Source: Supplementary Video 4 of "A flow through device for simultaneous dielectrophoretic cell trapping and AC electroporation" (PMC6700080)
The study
The authors build a flow-through microfluidic chip with gold half-ring electrodes (75 µm inner radius) facing a ground line. They test what a single AC signal does to the position and the membranes of suspended HEK-293 human embryonic kidney cells, using simulation, polystyrene particles and live cells.

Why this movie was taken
It belongs to the membrane-integrity tests, made at two signal amplitudes, 4 and 5 Vpp; the label in the frame says 5 Vpp. The frequency chosen for the cell work is 7 kHz, and cells are suspended in 7% sucrose solution. Cells carry Calcein AM (green, epifluorescence), a permeant dye that becomes fluorescent through esterases in living cells; its intensity reports how much dye a cell holds. A separate control measured photobleaching. There is one panel. The drawn white ellipse is labelled as the trap edge; it is an annotation, not fluorescence. Playback is marked 4x; no clock or scale bar is visible, and the frame interval and the flow rate for this clip are not stated.

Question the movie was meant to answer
What happens to the calcein signal and the position of cells in the trapping region during exposure to the 5 Vpp signal?

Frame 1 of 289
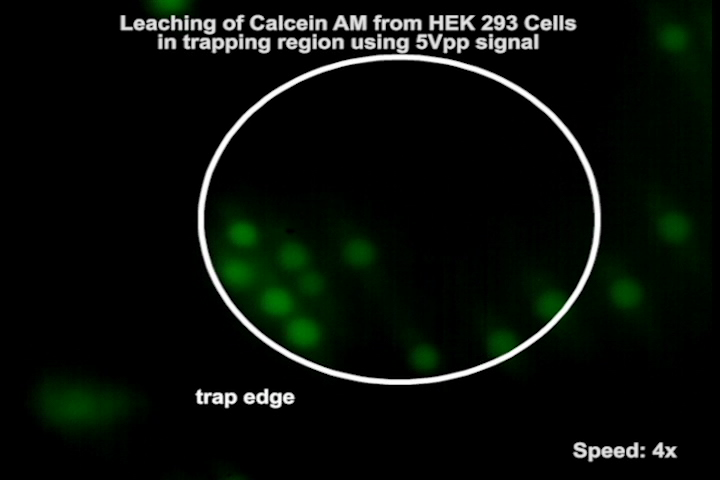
The cells here are rounded, suspended HEK-293 cells, each using its plasma membrane to hold in a dye it made itself. Calcein AM crosses the membrane uncharged, and esterases in living cells cleave it to charged, fluorescent calcein, which an intact bilayer retains. Signal in a cell therefore reports both past esterase activity and present retention.

In low-conductivity sucrose, a kilohertz field charges the thin, insulating membrane like a capacitor. The same field polarizes the whole cell, so its gradients near the half-ring electrode can push the cell by dielectrophoresis, alongside drag from any flow. The experiment asks whether 5 Vpp, while positioning cells, also raises transmembrane voltage enough to open the bilayer and let calcein out.

At this moment about ten cells within the marked trap edge still hold calcein. Six cluster at one side, the others are spread along the same half, and the opposite half is empty, so trapping may already have begun, though one frame cannot show it. The cells differ in brightness, probably through loading, focus or earlier loss. The haze around the cluster could be defocused light or escaped dye. Cells outside the edge offer a useful comparison; one is smeared, either moving or out of focus.

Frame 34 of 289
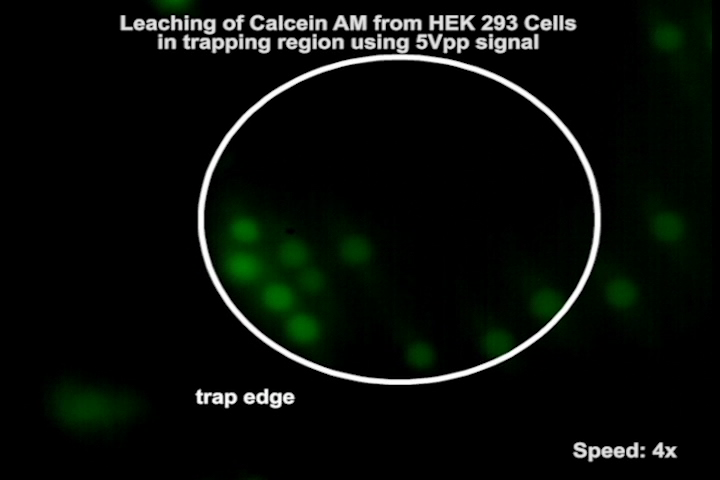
The cells are being drawn slowly toward the half-ring from both sides, while their membranes still retain most of their calcein. Cells on the side away from the cluster, both inside and outside the edge, creep toward the cluster by a fraction of a cell diameter. The smeared cell beyond the closed side moves the opposite way, toward the trap, and the clustered cells shift mainly toward the trap interior. One uniform stream could not drive these opposing paths. Mammalian cells in low-conductivity medium are often repelled by strong field at low frequency (monocytes, PMC7345647), and this negative dielectrophoresis could push clustered cells off the gold. It should not draw the smeared cell toward the electrode's outer side, where the field in the authors' simulation is strongest. Electrically driven circulation, which is strong at kilohertz frequencies near electrodes in calculations (PMC12473285), or a slow local backflow is a better guess for that cell.

The smeared cell is probably out of focus, because its drift is too slow to blur it that much. Nearly every cell dims, by about a fifth outside the trap and on its far side but only about a tenth in most of the cluster, so bleaching or focus could explain this as well as leakage. No cell has abruptly emptied, so there is no clear sign yet of membrane failure specific to the trap.

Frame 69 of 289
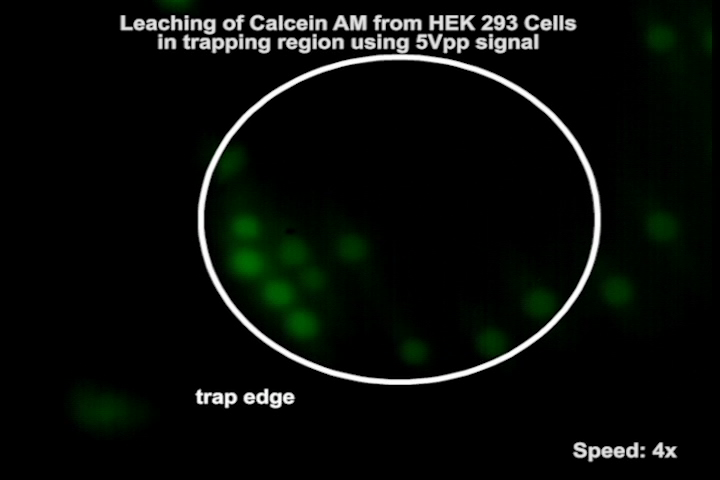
The trap gains a calcein-positive cell while the cells already inside hold their places and keep much of their dye. The newcomer appears faintly at the edge, beside the cluster, then strengthens as it edges inward. Its brightening probably means it is leaving cover behind the opaque gold or coming into focus, rather than making more calcein.

Cells on the far side, inside and outside the edge, continue their slow, steady creep toward the cluster, while the smeared cell still approaches from the opposite side. This supports inward transport, with both dielectrophoresis and electrically driven flow still possible. The smeared cell's rear advances more than its front as it dims, so the electrode may be hiding it; its fading is therefore poor evidence of leakage.

Several other cells dim gradually, without sudden emptying or an obvious difference across the edge. Slow permeabilization is possible, but bleaching and focus remain adequate explanations.

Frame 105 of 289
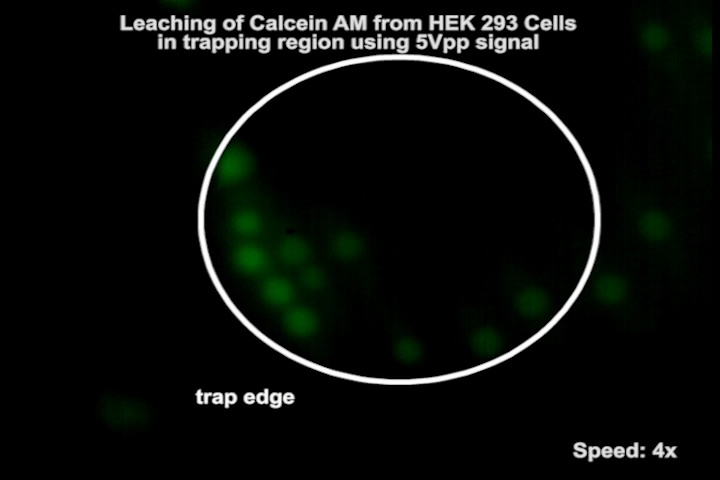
The newly arrived cell proves to be well loaded with calcein, so its membrane has kept much of its dye on the way into the trap. It barely moves, yet grows from a faint patch into one of the brightest cells. Calcein synthesis is unlikely to produce such a selective rise; emergence from behind the gold fits better. Gold may also have shaded it from bleaching light, so its brightness does not prove that its neighbours leaked.

The smeared cell outside shows the reverse: its rear advances while its front stays almost fixed, and its signal shrinks, strengthening the case that it is sliding behind an electrode rather than emptying.

Far-side cells keep creeping toward the cluster at a similar pace on both sides of the edge, so transport extends beyond the trap. Clustered cells shift only slightly, perhaps near a balance of forces. Most cells dim a little further, inside and out, still without selective or sudden loss that would identify electroporation.

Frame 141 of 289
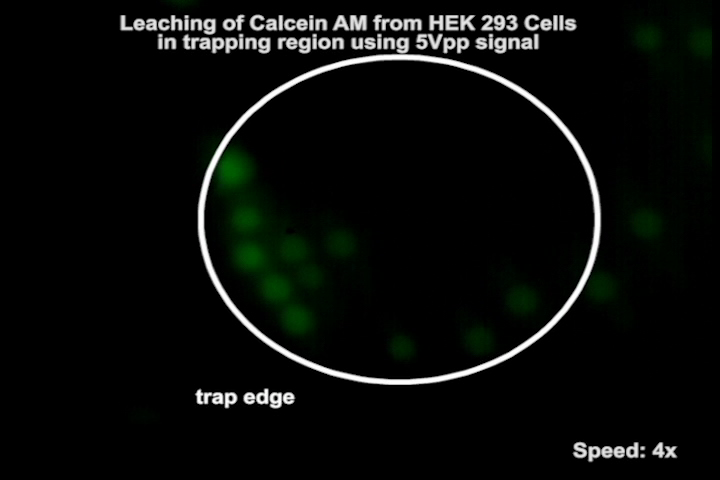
The cells keep converging on the cluster, and movement is smallest for those already in it. The outside cells and the far-side trapped cells still creep fastest, some slightly faster than before, those nearer the cluster cover less ground, and the clustered cells barely move. One outside cell now reaches the trap edge. The latest arrival shifts slightly along the edge toward its neighbours while the cluster's near end edges toward it, so the group tightens slightly. This pattern fits clustered cells sitting where dielectrophoretic force, drag and perhaps cell contact nearly balance, though it cannot separate these forces.

The smeared outside cell has almost vanished. Its signal faded gradually as its rear kept advancing, which favours sliding behind gold over membrane rupture, although leakage cannot be excluded.

The newcomer has stopped brightening, as expected once it is mostly uncovered. The other trapped cells lose a little more calcein signal but remain distinct. Outside cells have kept about half of their starting signal, and most clustered cells slightly more. Slow leakage through small pores is possible, but bleaching still explains this without membrane damage.

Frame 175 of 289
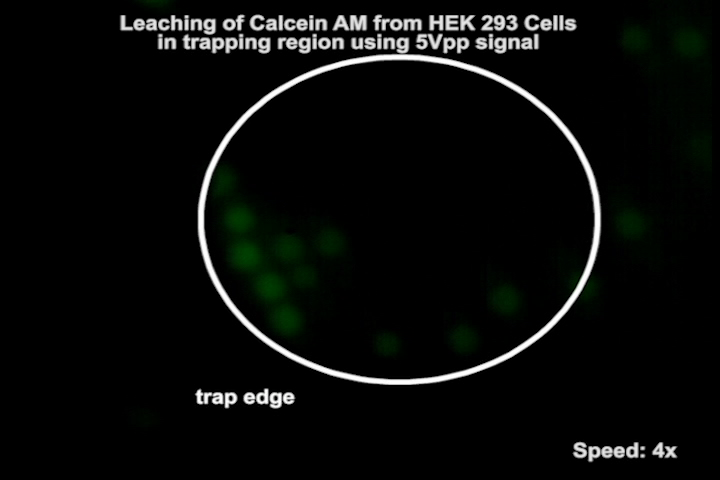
The drift through the trap changes: it strengthens on the mouth side and turns on the closed side, and the late arrival slides out of view. Far-side cells roughly double their speed toward the cluster. Beyond the closed side, a cell at the margin that had crept toward the electrode turns and heads away. The clustered cells, nearly at rest before, shift in that same direction by up to a third of a diameter. One stronger current probably explains these shared motions, but neither pump rate nor field is reported here.

The late arrival, the trap's brightest cell, stays bright at first, then loses about half its peak calcein signal and most of its visible area, while its neighbours dim by less than a fifth. Bleaching alone cannot explain that. It slips outward as it fades and shrinks to a sliver along the edge, where a companion movie of this chip shows opaque gold, so hiding is more likely than emptying. In the authors' simulation the field is strongest on the electrode's outer side, not inside the trap, which also weakens the case for a pore opening just here. No spreading dye cloud is visible, though leakage cannot be excluded.

The outside cell crossing the far edge only seems to fade. That side is the half-ring's open mouth, without gold, and the drawn line covers the cell's middle while its uncovered parts stay about as bright as its neighbour. The remaining trapped cells keep visible dye.

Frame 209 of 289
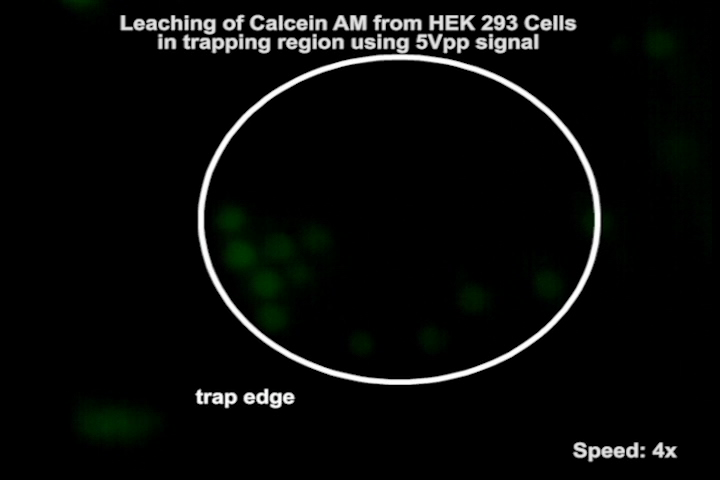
The stronger drift now carries free cells in one direction on both sides of the trap, while the trap restrains its cluster. Far-side cells travel about a cell diameter. Clustered cells move less, most of them about a quarter of a diameter or less, although the one at the cluster's mouthward end slides nearly half a diameter toward the rest. Dielectrophoretic force, helped by cell contact, probably resists the drag.

Beyond the closed side, the smeared patch reappears, brightens and lengthens away from the trap, while the cell at the margin runs the same way. The smear is probably the earlier cell sliding back out from behind gold, so its disappearance need not have meant that it emptied. That in turn weakens a leakage reading of the late arrival, which vanishes completely early in this interval as it moves under the gold, though leakage remains possible.

At the mouth, the cell that was under the drawn line is distinct again just inside it, and the next outside cell now passes beneath the line. These are interruptions by the annotation, not losses of dye. The clustered cells dim gradually but keep visible dye, so slow leakage remains inseparable from bleaching.

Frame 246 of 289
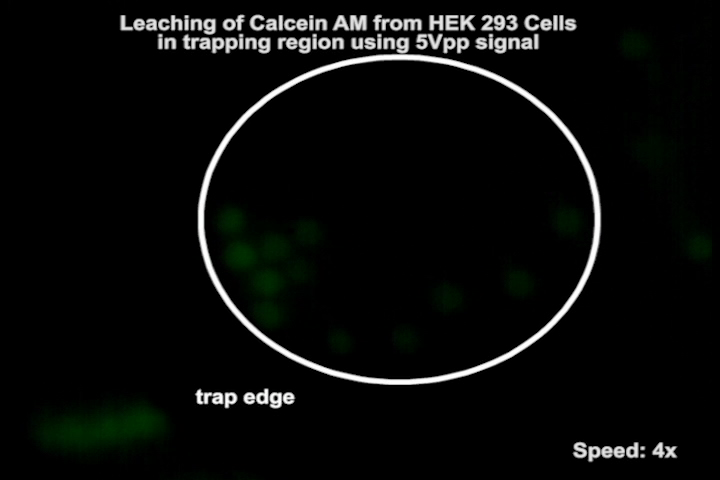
The trap takes in another cell through its open mouth while holding its cluster almost still against the shared drift. This cell keeps a distinct calcein signal once it clears the drawn line, so its membrane has retained dye on the way in.

Far-side cells, inside and out, drift nearly one cell diameter toward the cluster, most of them more slowly than before, and a new cell follows from farther out. Clustered cells shift much less, and those against the closed side hardly at all, so a local barrier, probably dielectrophoretic with help from cell contact, still balances the drag.

Beyond the cluster, the smear lengthens away from the trap and brightens, its inner end almost fixed where the gold's outer edge lies. It now spans several cell diameters, so a single cell looks too simple: at least one more cell is probably emerging behind the first. A leaked calcein plume is possible, though brightening argues against simple dilution.

Clustered cells keep dimming gradually, which still cannot separate slow leakage from bleaching.

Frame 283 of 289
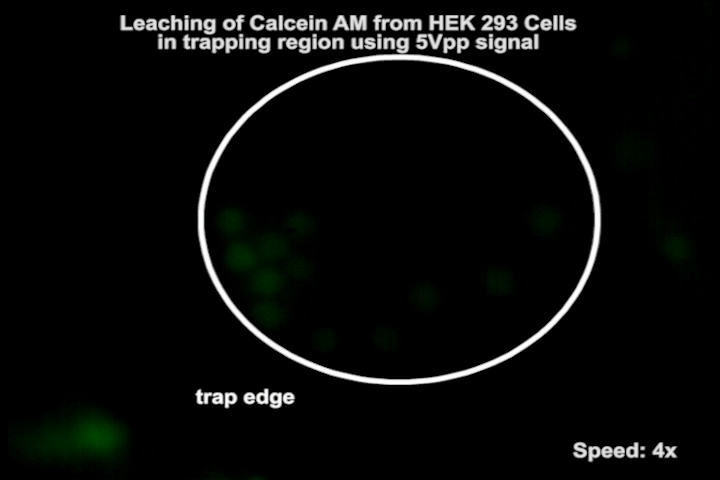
The trap keeps holding its clustered cells while the shared drift, now gentler, carries other cells toward or away from it. Cells against the closed side stay in place, but the cluster's loosest inner cell slides toward them, so the group packs slightly tighter. Far-side cells, inside and out, advance about two thirds of a cell diameter together. This again fits drag opposed by a local dielectrophoretic barrier, with cell contact helping.

Beyond the cluster, the smear's inner end brightens strongly and then pulls away, moving outward faster as a rounded body with a dimmer stretch ahead of it. A calcein-loaded cell has probably cleared the gold behind an earlier one. It is probably not the late arrival, which vanished under a stretch of gold about eight cell diameters away. Dye held in a compact body while moving also weakens the plume explanation. The body far outshines the trapped cells, perhaps because gold spared it bleaching light.

Calcein fades a little further in most other cells, including those outside the trap, but none suddenly empties. The 5 Vpp signal may be opening small pores, but this clip cannot show that without the bleaching control.

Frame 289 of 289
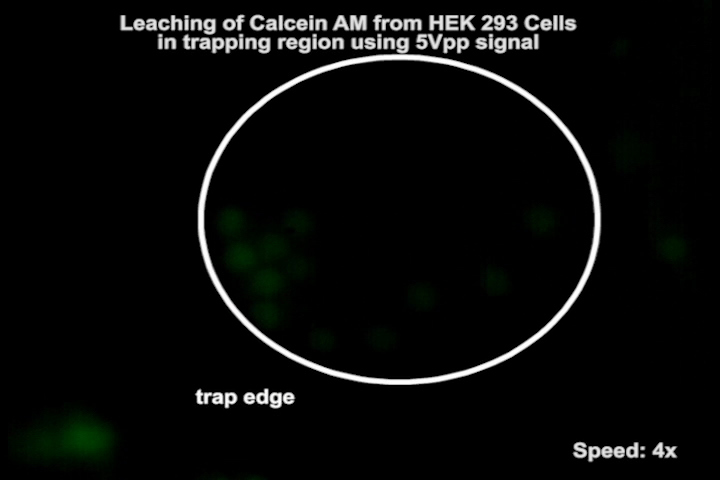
The trap ends the clip still holding its cluster against the drift, with calcein dim but visible in the retained cells. Clustered cells do not measurably move in this short interval, while far-side cells, inside and out, creep on together by a small fraction of a diameter. Beyond the cluster, the bright body travels outward about three times as far. Probably it has escaped from behind the gold, and faster flow or dielectrophoretic repulsion from the electrode's outer side, where the authors' simulation puts the strongest field, may add to its speed.

The dimmer stretch ahead of it fits an earlier cell in front, but dye leaked downstream would lie there too, so a plume remains possible.

No cell empties or clearly dims in this interval. Over the clip, cells on both sides of the edge faded gradually. The sharp losses occurred beside gold on the closed side, and the brief fading at the mouth came from the drawn line. Positioning is therefore well supported; membrane opening at 5 Vpp is plausible but needs the bleaching control.

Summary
Calcein-loaded HEK-293 cells hold dye behind intact membranes, while the field polarizes the cells and fluid drag moves them. Times are frame numbers because real intervals are not stated. At frame 1, ten cells lie within the marked edge, six of them clustered against the half-ring's closed side; the far edge is its open mouth. Through about frame 141, cells on opposite sides creep toward the electrode, which probably reflects slow fluid motion plus dielectrophoresis, and a late arrival brightens at the closed side as it leaves the gold. Between about frames 141 and 175 the drift changes: mouth-side cells speed up, cells beyond the closed side turn back, and the cluster shifts the same way. The late arrival fades as it slips back under the gold and is gone by about frame 190. Two cells enter through the mouth by frames 209 and 246, dimming only while the drawn line covers them. The cluster packs tighter and nearly stops, probably where dielectrophoretic force balances drag. By frame 289, all ten original cells remain inside, joined by those two. A bright body moves outward beyond the cluster. Calcein fades gradually on both sides of the edge.

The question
The movie answers the question partly. For position, the answer is fairly clear: clustered cells are retained and, except for the loosest inner one, barely move between frames 246 and 289, while other cells drift toward them. The forces cannot be separated without a field-off period or a known flow rate. For calcein, trapped cells lose much of their signal but never visibly empty: the six clustered at the start keep about 22–36% of it by frame 289. Cells outside fade at least as fast: by frame 141 they keep about 46–50%, against 55–74% in those six. The movie therefore does not show leakage specific to the trap. The title's "leaching" is possible through small pores, but it needs the separate photobleaching control. The late arrival's loss around frames 158–190 is probably hiding by gold, and the dimming at the mouth is the drawn line; neither is reliable evidence of leakage.

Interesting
1. Cells that were hidden look brighter. The late arrival at frame 141 and the body beyond the cluster from frame 264 both outshine every cell that stayed exposed in the trap. Bleaching may drive much of the fading; moderately sure, since loading and field exposure also differ, and a cell newly in view at frame 246 was no brighter than the clustered ones. Brief, intermittent illumination with field on and off would test this.

2. Clustered cells hold a stable position after frame 209 although calcein keeps falling. In low-conductivity medium, strong permeabilization should change a cell's polarizability and hence its trapping. Stability may mean that membranes stay largely insulating, but my confidence is low because neighbours and drag could also hold cells. Tracking isolated cells with propidium iodide, then switching the field off, would test both permeability and recovery.

3. Drift beyond the closed side reverses after about frame 141, seen in a marginal cell and in the smeared signal, just as mouth-side cells speed up. A stronger through-flow overcoming local circulation would explain all three; the reversal is clear, its cause is not. Tracer beads, imaging from the side not covered by gold, and controlled flow steps would separate the explanations.

